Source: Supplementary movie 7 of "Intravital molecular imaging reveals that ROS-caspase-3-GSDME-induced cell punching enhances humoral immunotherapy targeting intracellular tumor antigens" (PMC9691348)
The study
The authors immunize mice with the far-red fluorescent protein tfRFP, inject B16 mouse melanoma cells that carry tfRFP inside them into the spleen, from where they travel to the liver, and image the liver in living, anaesthetised mice.

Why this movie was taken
It follows tumour cells made to express a high level of gasdermin E (GSDME) fused to GFP (GSDME-GFPhi tfRFP-B16 cells) in a tfRFP-immunized mouse. GSDME is a protein whose cleaved form is known to be able to perforate cell membranes. Green is GSDME-GFP; magenta is tfRFP. Single panel, intravital imaging of the exposed liver; the methods describe a spinning disk confocal with a 20x air objective, z steps of 3 µm and scans every 30 or 60 s, with cells injected during scanning. The legend says within one hour after injection; the last frame's clock reads 01:40:00 (units not given). A fixed white arrow is drawn; its target is not explained. Scale bar 20 µm.

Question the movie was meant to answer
What happens over time to the GSDME-GFP and tfRFP signals of these tumour cells in the liver of an immunized mouse?

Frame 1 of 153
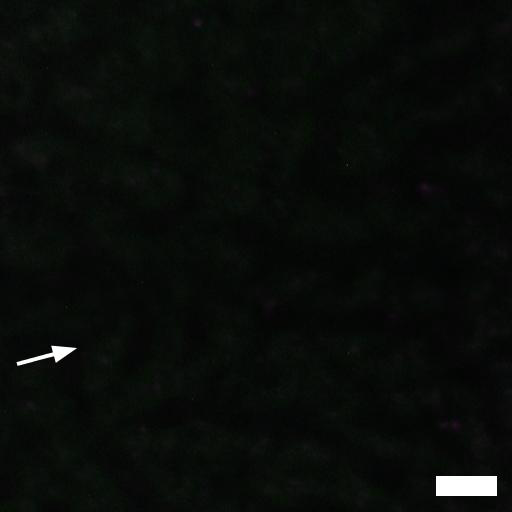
The liver of a living, tfRFP-immunized mouse is still waiting for its tumour cells. Plates of hepatocytes are separated by sinusoids, narrow capillaries that receive portal blood draining from the gut and spleen, so melanoma cells injected into the spleen are carried here and tend to lodge where the vessels are narrower than they are. Sinusoids are also lined by Kupffer cells and patrolled by leukocytes, and immunization should have added tfRFP-specific antibodies and T cells. The B16 cells carry tfRFP inside them, hidden from antibody while the membrane is intact. They also carry abundant GSDME-GFP: in other systems, caspase-3 or granzyme B cleaves GSDME, and its N-terminal part perforates the plasma membrane. The experiment asks whether these cells keep both proteins or lose them, and in what order.

No tumour cell is recognisable yet. Hepatocytes give only a faint, patchy glow, seen only after strong brightening and probably autofluorescence, and the darker bands between them are probably sinusoids. A few dim specks in the tfRFP channel, only a few micrometres wide, are much too small for whole B16 cells; they could be autofluorescent granules or tfRFP-bearing debris. The tissue beside the arrow holds no distinct cell, so this is a near-empty baseline.

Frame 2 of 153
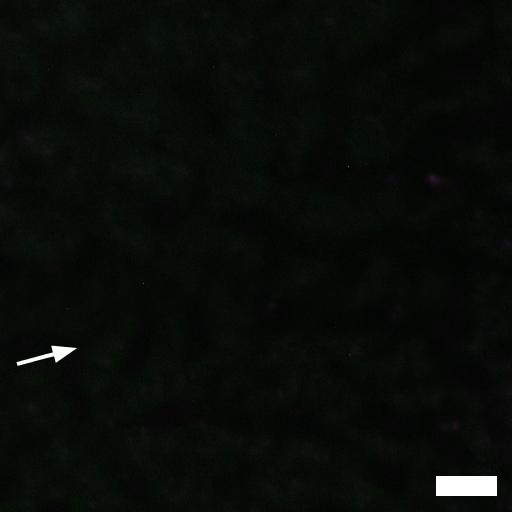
The liver has still not caught a tumour cell in this field: no cell-sized body carries GSDME-GFP or tfRFP, and the tissue beside the arrow remains empty, so there is no GSDME response to read yet. The hepatocyte plates keep their faint glow and the probable sinusoids keep their course, with differences no larger than noise and compression.

Only the small tfRFP-channel specks differ. The brightest sits about 4–5 µm from its former place, the pair near the scale bar stays put but is dimmer, and several others have faded or vanished. Because they do not shift together, simple sideways movement of the whole liver is not enough to explain this. Some specks may be granules or debris carried by blood or inside mobile sinusoidal cells, while breathing could tip others out of the focal plane. Two frames cannot separate these, and fading specks should not be taken as tumour cells losing tfRFP.

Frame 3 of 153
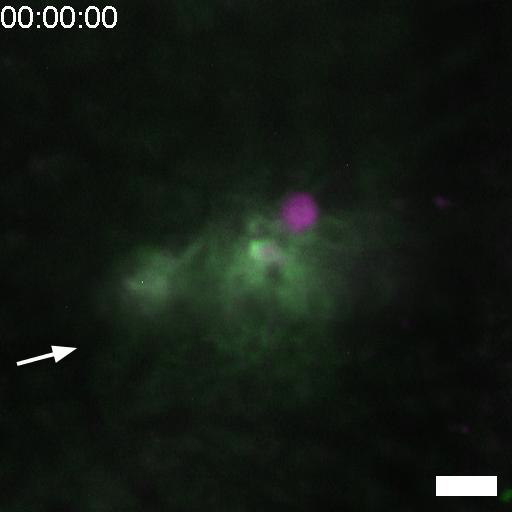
Tumour material has now reached this stretch of liver, and the clock starts here at 00:00:00, so the first two frames were the pre-arrival baseline. A round body about 12 µm across, the size of a B16 cell, is evenly filled with tfRFP, which suggests its membrane still holds that protein in. It shows little or no GSDME-GFP of its own. Beside it lies a bright irregular core with a haze spreading over roughly 70–80 µm, and a second blurred patch sits nearer the arrow. GSDME-GFP dominates the haze, but tfRFP is in it too, so this is not GSDME-GFP spreading alone.

The haze is far wider than one cell. Both proteins could already be leaking from ruptured cells, or intact cells carrying both could be lodged above or below the focal plane, their light scattered by hepatocytes. The shared haze fits scattered light well. The tfRFP-only body could be a low expresser, a cell that has lost GSDME-GFP, or one that moved between channel exposures. A single time point cannot show pore formation or the order of loss.

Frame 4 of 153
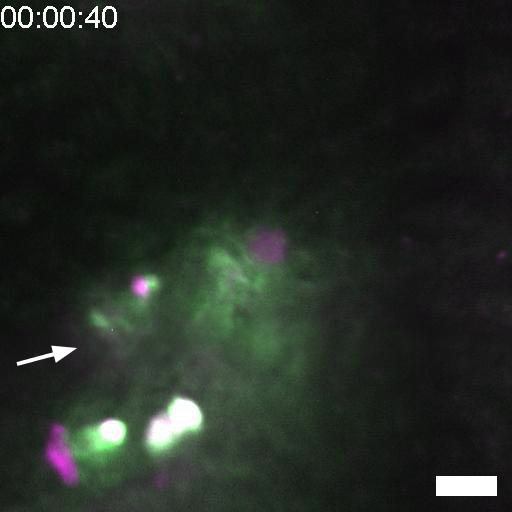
More tumour cells have arrived with portal blood within one 40 s step. Two touching bodies about 11 µm across and a third slightly smaller one now fill tissue that was empty, each saturated for both GSDME-GFP and tfRFP. They seem to retain both proteins, but saturation could hide partial loss. The third has GSDME-GFP beside it without matching tfRFP, perhaps a leak, a displaced fragment, or movement between channel exposures. A tfRFP-only body about 20 µm long is probably a cell squeezed into a sinusoid, or one smeared by motion.

The earlier round body, its haze and a distant speck shifted together by about 15 µm, so the liver or image alignment moved and that cell probably stayed lodged. It still lacks GSDME-GFP, making movement between exposures a weaker explanation. Its dimmer tfRFP could reflect leakage or changed focus. The haze persists too; protein free in flowing blood should wash away, so trapped protein or scattered light seems likelier.

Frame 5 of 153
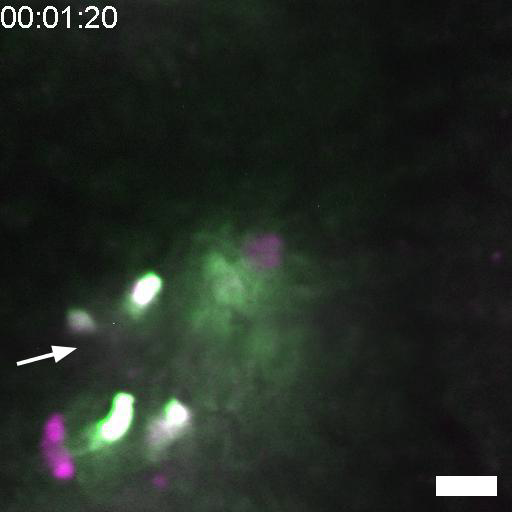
Blood flow and the narrow sinusoids are still rearranging the tumour cells, and none shows a clear one-way loss of protein. Where a small tfRFP spot and a GSDME-GFP spot lay side by side 40 s ago, a body about 9 by 13 µm is now saturated for both. A cell settling or coming into focus explains this better than leakage, so signals lying apart in one frame are weak evidence of rupture. A dimmer body carrying both proteins lies just beyond the arrow tip.

The third cell's place now holds a bent body almost 20 µm long, probably that cell moulded to a sinusoid, or joined by another; its GSDME-GFP tail persists. Of the touching pair, one has dimmed in both channels, which could mean lysis or a change of depth. The elongated tfRFP-only body now has two lobes, so it may be two cells in a row, not one squeezed cell as I suggested. The haze and its tfRFP-only neighbour remain.

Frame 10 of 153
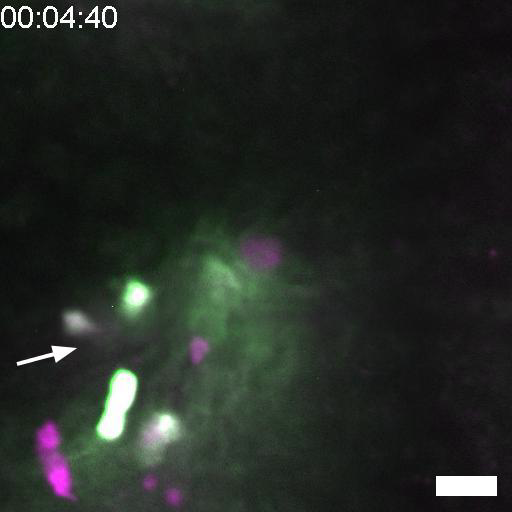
The tumour cells are mostly holding both proteins while blood flow and the narrow sinusoids reshape them, though one may be starting to fail. The cell beyond the arrow tip, on the side facing the haze, loses much of its saturated area, shrinking from about 9 by 13 µm to a roughly 9 µm body with a GSDME-GFP rim around a core carrying both. A tfRFP-only patch sits on its edge at 00:03:20 and is gone 40 s later. That could be tfRFP escaping through a damaged membrane, but a passing fragment or a depth change would look similar.

The bent body first straightens as its GSDME-GFP tail fades, then lengthens steadily from about 15 to 23 µm from 00:02:00, ending with a waist. It is probably squeezing along a sinusoid, or is two cells in line; it stays saturated for both.

The dimmed member of the touching pair partly brightens again, favouring focus over lysis. The haze persists, while a new 7–8 µm tfRFP-only body beside it appears too abruptly to interpret.

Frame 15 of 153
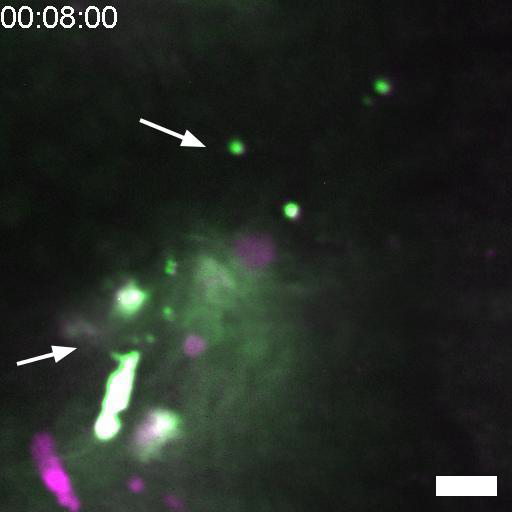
At least one tumour cell is now being drawn out along its vessel and may be shedding pieces under blood flow. The elongated body lengthens from about 24 to 31 µm, its end nearest the haze tapers to a point by 00:06:40, and at 00:07:20 a thin GSDME-GFP strand runs from that point toward a row of 2–3 µm beads. By 00:08:00 no strand is visible, short prongs remain and the beads have rearranged. They may have pinched off, or may still hang on threads too thin to see; the body itself stays saturated for both proteins. Arrested tumour cells elsewhere shed such pieces under shear, so this need not mean GSDME pores.

Spheres of about 3.5–5 µm appear farther away at 00:06:00, before the strand, so their source is unknown. A second arrow marks them; three stay put while others pass through. All three carry GSDME-GFP. The largest is also saturated for tfRFP and another has it clearly, while the one at the arrow has much less. By 00:08:00 tfRFP is already dimming in the two richer spheres.

The body beside the first arrow fades in both channels while its neighbours stay bright: leakage, or a local change of depth. The cell I thought might be failing grows irregular but keeps both proteins, so that reading is weaker.

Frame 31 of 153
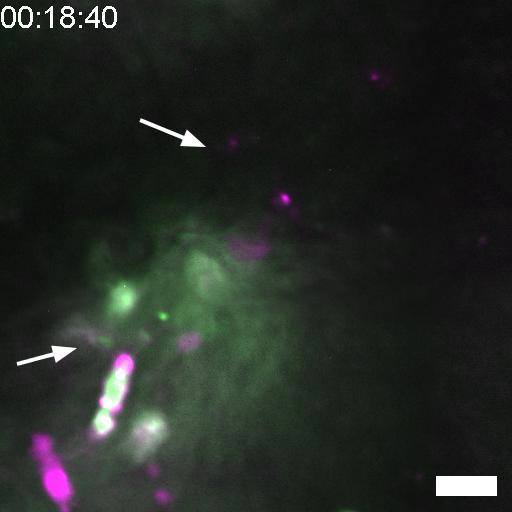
The tumour material is losing most of its GSDME-GFP in two places while part of its tfRFP stays behind. The three spheres near the second arrow go from bright to almost no GSDME-GFP between 00:08:40 and 00:11:20, the largest losing over 90% within about 80 seconds. Their tfRFP dims over the same minutes, but a remnant remains as a steady spot about 2 µm wide. The elongated body turns tfRFP-dominant at its tapered end from about 00:13:20. By 00:18:40 its GSDME-GFP signal is down by at least a third, though much of its middle is still saturated, and tfRFP outlines a pinched, lobed body.

A membrane that suddenly opens could release GSDME-GFP and free tfRFP and leave bound or clumped tfRFP; the spheres' speed fits this. Alternatively, Kupffer cells may engulf the material. They can take up antibody-coated cells in the liver within minutes (PMC5048169), and acid dims EGFP more than the far-red protein mKate2 (PMC4207750). General bleaching fits poorly because the haze persists.

Other cells lose the two proteins together: the irregular cell nearer the haze dims modestly in both while extending short processes before rounding again, and the cell beside the elongated body fades in both.

Thin GSDME-GFP strands again link the beads to the elongated body from 00:10:00 and disappear by about 00:13:20, so the earlier beads had probably not all pinched off.

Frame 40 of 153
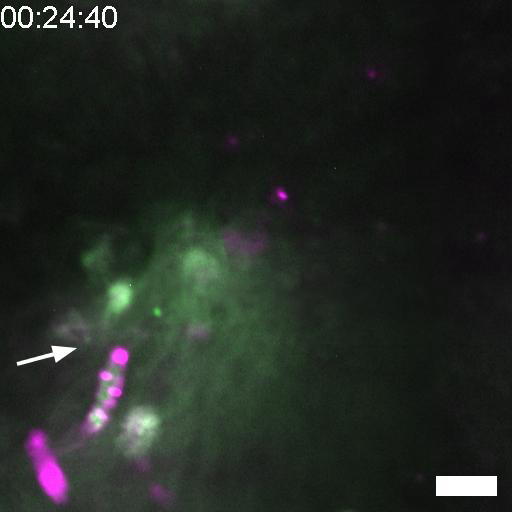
The elongated body keeps losing GSDME-GFP while its tfRFP separates into compartments. From 00:18:40 to 00:24:40 its GSDME-GFP signal falls by more than half and its tfRFP by about a quarter. Only dim GSDME-GFP patches remain between tfRFP-filled spheres, brightest at the end away from the haze. One sphere is about 6 µm wide at the end nearest the haze and several along the body are 3–4 µm. The smaller ones change places every minute or two, while the whole stays close to 30 µm long and outlined by tfRFP.

Sealed fragments or blebs of a dying cell seem likelier than one pore-riddled cytoplasm, which should empty more evenly. They could also be phagosomes in a Kupffer cell, where acid would dim GFP first, but no marker shows a macrophage. Leakage of GSDME-GFP through pores remains possible.

The loss is local: the rounded cell nearer the haze keeps both proteins, with a faint GSDME-GFP branch now extending from it around a dark round space, and the mottled neighbour keeps both. The large tfRFP-only body stays bright, while the small one beside the haze fades. The round tfRFP-only cell that arrived first has faded to a ragged crescent, so tfRFP can also be lost, or leave focus, in a cell with no visible GSDME-GFP.

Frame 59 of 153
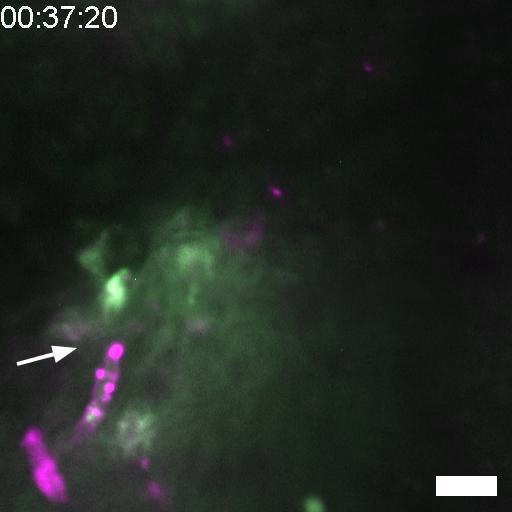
The elongated body has passed from active break-up to slow fading. Its GSDME-GFP keeps falling, until by 00:37:20 about a sixth of its early signal remains, in weak patches mainly at the end away from the haze. Its tfRFP has fallen less, by roughly two-fifths, and the spheres stay bright. Unlike before, the spheres now hold nearly the same places for over 12 minutes. Settled, membrane-sealed blebs of a dying cell would do this, but so could cargo in a stationary Kupffer cell. Persistent tfRFP means the spheres themselves are not freely leaking it.

The mottled neighbour gradually dims in both channels and breaks into finer patches, so it does not follow the GSDME-GFP-first order; leakage, degradation or a depth change could explain it. A small GSDME-GFP speck near the haze, steady until then, fades within about two to three minutes and is gone by 00:30:00. The cell nearer the haze stays bright for GSDME-GFP, brightens in tfRFP, and becomes notched and elongated beside its faint branch. The large tfRFP-only body keeps its width but becomes less uniform and about 15% dimmer, perhaps starting to lose tfRFP. The haze fades slowly in both channels. A GSDME-GFP body that shows at the field's edge from about 00:28:00 may simply have drifted in with the tissue.

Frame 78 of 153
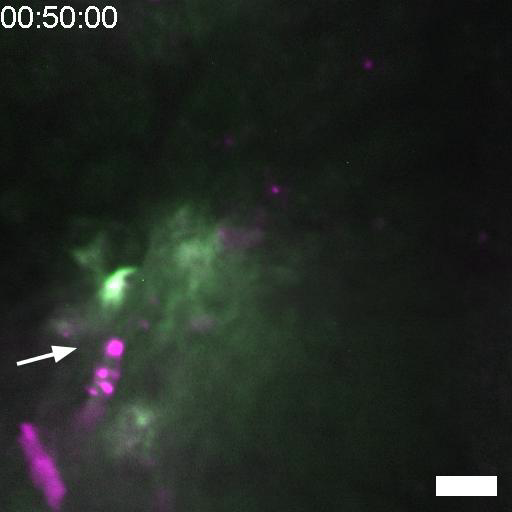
The elongated body is still losing GSDME-GFP, and its tfRFP is gathering into fewer compartments. The GSDME-GFP patch at the end away from the haze fades steadily and is almost gone by 00:46:00. The tfRFP sphere beside it also disappears between 00:44:00 and 00:46:00, leaving a dim tfRFP smear. That end has probably lysed, been cleared or left the focal plane. The 6 µm sphere nearest the haze stays bright, while the middle spheres shift and cluster by 00:50:00, so the arrangement is not as settled as I suggested. Sealed blebs and phagosomes both remain possible.

The cell nearer the haze grows a curved process by about 00:41:20 and keeps it, bright for GSDME-GFP and now for tfRFP as well, so it has lost neither protein. It may be moulding around a neighbour or vessel wall, and shows no sudden release. The large tfRFP-only body becomes slimmer and slightly dimmer.

The GSDME-GFP body at the field's edge shrinks from view after 00:42:40 and is gone by about 00:45:20 while most landmarks barely move, so whole-field drift alone is a poor explanation.

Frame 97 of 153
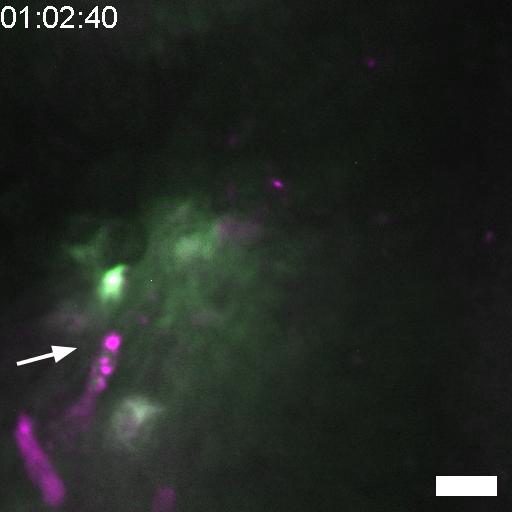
The elongated body's contents are being sorted and reduced inside an outline that holds together. Its middle tfRFP spheres touch and regroup at 00:52:00, then give way to smaller ones of about 2-3 µm by 01:02:40, and the large sphere nearest the haze shrinks slightly. The body's tfRFP reaches its lowest level at about 00:58:40, near 40% of its early signal. From 00:56:00 a small round compartment holds GSDME-GFP with little tfRFP, dimming by the end, so some GSDME-GFP has outlasted its general loss. Compartments that move and shrink within one tfRFP-rimmed envelope fit digestion in a Kupffer cell somewhat better than free blebs. A collapsing tumour cell remains possible, and the faint tfRFP tail could be leaked protein or part of either cell.

The mottled neighbour brightens again in both channels, tfRFP slightly more than GSDME-GFP, and sharpens into a pointed body about 15 µm wide with a GSDME-GFP-rich edge and a tfRFP-bearing core. Its earlier dimming was therefore partly a depth effect, though a host cell wrapping it could add the edge. The cell nearer the haze keeps both proteins as its process shortens. The large tfRFP-only body dims further.

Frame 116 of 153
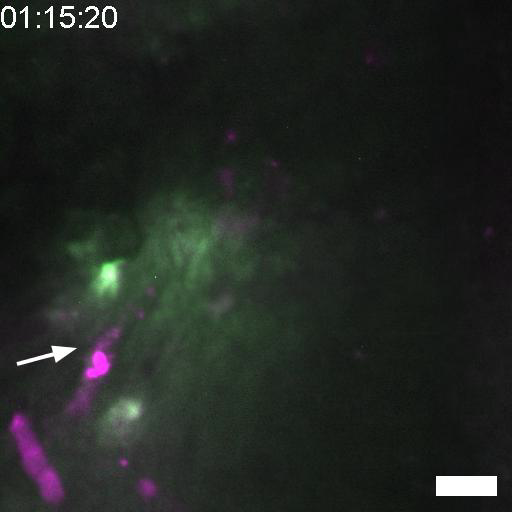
The elongated body is drawing its scattered tfRFP compartments into one central mass. The 5–6 µm sphere nearest the haze stays near its end until 01:06:40. By 01:09:20 it no longer sits there, and spheres crowd the middle. They cluster by 01:11:20 and become a bent mass about 8–9 µm across by 01:15:20. Dim tfRFP still marks both ends, over roughly 30 µm. Macrophages elsewhere carry phagosomes toward the cell centre and fuse them, so a Kupffer cell gains some support. However, diffuse tfRFP along the ends could equally be leftover tumour cytoplasm, with touching blebs too bright to resolve. The body's tfRFP signal climbs by about a third before 01:09:20, faster than new synthesis should allow, so some compartments have probably rolled back into focus. The GSDME-GFP compartment is lost from view by about 01:09:20; acid quenching, selective loss or this same change of depth could explain it.

The brightest tfRFP spot left by the earlier spheres also vanishes, between 01:05:20 and 01:08:40, by clearance or a depth change. The mottled neighbour's GSDME-GFP edge loses its point and is concentrated in a patch on one side. The cell nearer the haze still keeps GSDME-GFP. The large tfRFP-only body changes little, so its earlier dimming was not a rapid, continuing leak.

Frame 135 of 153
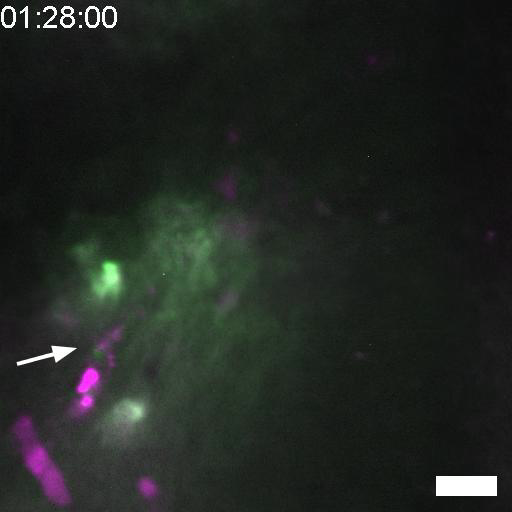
The elongated body is still repacking its tfRFP, now away from the end facing the haze. The bent mass breaks into lobes at 01:17:20, rounds up to about 6 µm by 01:19:20, then stretches to roughly 9 by 5 µm as it moves several micrometres. Ahead of it, diffuse tfRFP gives way to a distinct compartment of about 4 µm by 01:21:20. On the haze side, smooth tfRFP becomes strings of 1–2 µm spots. Merging, moving compartments of mixed size fit phagosome traffic in a Kupffer cell, although blebs rolling over one another could look fused. My idea that the mass was gathering centrally now looks like a passing arrangement.

A dim GSDME-GFP patch flanks the mass from about 01:17:20 and lies between the spot strings by 01:23:20, so some GFP-bearing protein remains or has returned to focus.

The cell nearer the haze rounds up and keeps GSDME-GFP while its tfRFP dims slightly, and the mottled neighbour barely changes. The large tfRFP-only body fluctuates and ends about where it began, with no sudden release.

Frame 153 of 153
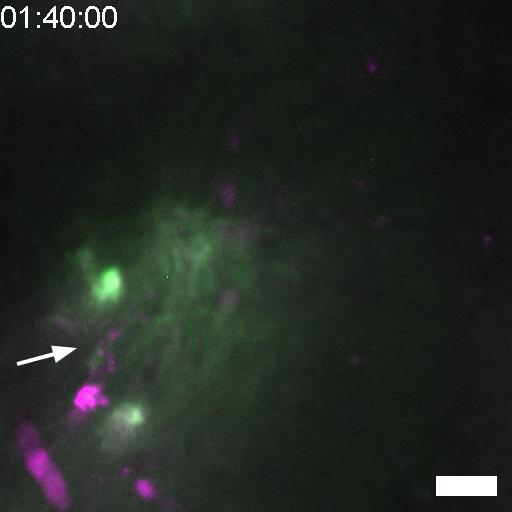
The elongated body has packed most of its remaining tfRFP into one mass at the end away from the haze. Its two bright compartments touch by 01:30:00 and look like a single mass of about 7 by 9 µm by 01:34:00, which turns knobbly and pushes out a side lobe by 01:40:00. Phagosomes fusing in a Kupffer cell would fit, but so would packed blebs of a dying cell, and renewed lobing argues against complete fusion. On the haze side, tfRFP thins to scattered 1–2 µm spots around a faint, persistent GSDME-GFP patch, so loss of GFP is nearly but not wholly complete.

The cell nearer the haze keeps GSDME-GFP, with less tfRFP, and ends more compact; the mottled neighbour barely changes. The large tfRFP-only body dims mainly at one end, perhaps by tilting out of focus.

Overall, the elongated body lost most of its GSDME-GFP and kept a large part of its tfRFP, while the neighbouring cells kept both proteins or faded in both. Without a death dye or macrophage marker, pore leakage, fragmentation and digestion cannot be separated.

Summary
Portal blood carries melanoma cells from the spleen into liver sinusoids, where the narrow vessels hold and deform them. Intact cells should keep both tfRFP and GSDME-GFP. Pores, rupture or digestion could release or dim either one. The field is empty before the clock starts, and tumour material is present at 00:00:00. By 00:01:20 several bodies hold both proteins, while others hold only tfRFP. One double-positive body stretches to about 30 µm and grows strands and beads by 00:07:20. Three small spheres lose almost all GSDME-GFP between 00:08:40 and 00:11:20, leaving small tfRFP spots. From about 00:13:20 the elongated body becomes tfRFP-dominant, starting at its tapered end, and by 00:24:40 its tfRFP lies in separate spheres. These shift, regroup and shrink, and most remaining tfRFP gathers into one knobbly mass by 01:40:00. The cell nearer the haze and the mottled neighbour keep both proteins to the end. Dying tumour cell, or tumour remains inside a Kupffer cell: the movie does not say which.

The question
Partly answered. The elongated body is saturated for both proteins in frames 5–15. By 00:37:20 about a sixth of its GSDME-GFP signal and somewhat over half of its tfRFP remain, and by frames 97–153 it is almost wholly tfRFP, in compartments. The three spheres lose GSDME-GFP within a few minutes. Their tfRFP dims too, but a remnant stays, so they show retention of some tfRFP rather than a clean order. The other cells do not follow: the cell nearer the haze dims in both during the first 15 minutes and then holds both, with tfRFP recovering for a time and dipping in the last half hour. The large tfRFP-only body never showed clear GSDME-GFP. Few cells, saturation and focus changes limit this. No frame shows pores or GSDME cleavage. The paper's Movie S2, of tfRFP-B16 cells in an immunized mouse, also shows a stretched cell turning into tfRFP spots within minutes and later a compact mass, and Movie S3 shows particles forming in a non-immunized mouse. Break-up is therefore not tied here to added GSDME or to immunity, and no non-immunized GSDME-GFP movie is available for comparison.

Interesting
1. GSDME-GFP leaves the three spheres in a few minutes, but the elongated body over about half an hour, while some tfRFP stays behind in each. The fast loss fits a membrane opening; the slow one could be leakage or acid quenching in Kupffer-cell phagosomes, since acid dims EGFP more than the far-red protein mKate2 (PMC4207750). Low to moderate confidence. Label macrophages with F4/80, add a membrane-impermeant death dye, and use an acid-resistant tag on GSDME.

2. The large tfRFP-only body stays one continuous shape for 100 minutes, losing roughly two-fifths of its tfRFP signal between 00:25 and 00:59 and then holding nearly steady, while its GSDME-GFP-bearing neighbour breaks into compartments. Lower GSDME might protect cells, but the small round tfRFP-only cell faded, and Movie S2 shows both break-up and persistence without added GSDME; low confidence. Sort low and high expressers, include cleavage-resistant GSDME, and score break-up in many cells.

3. The haze carries both GSDME-GFP and tfRFP, fades by about half over the first hour and then persists, looking streaky by 01:40:00. Its steady mix of the two suggests light scattered from deeper cells that hold both proteins; released protein held along sinusoids or taken up by host cells is the rival. Take deeper z-stacks and stain fixed liver for GFP with endothelial and macrophage markers.

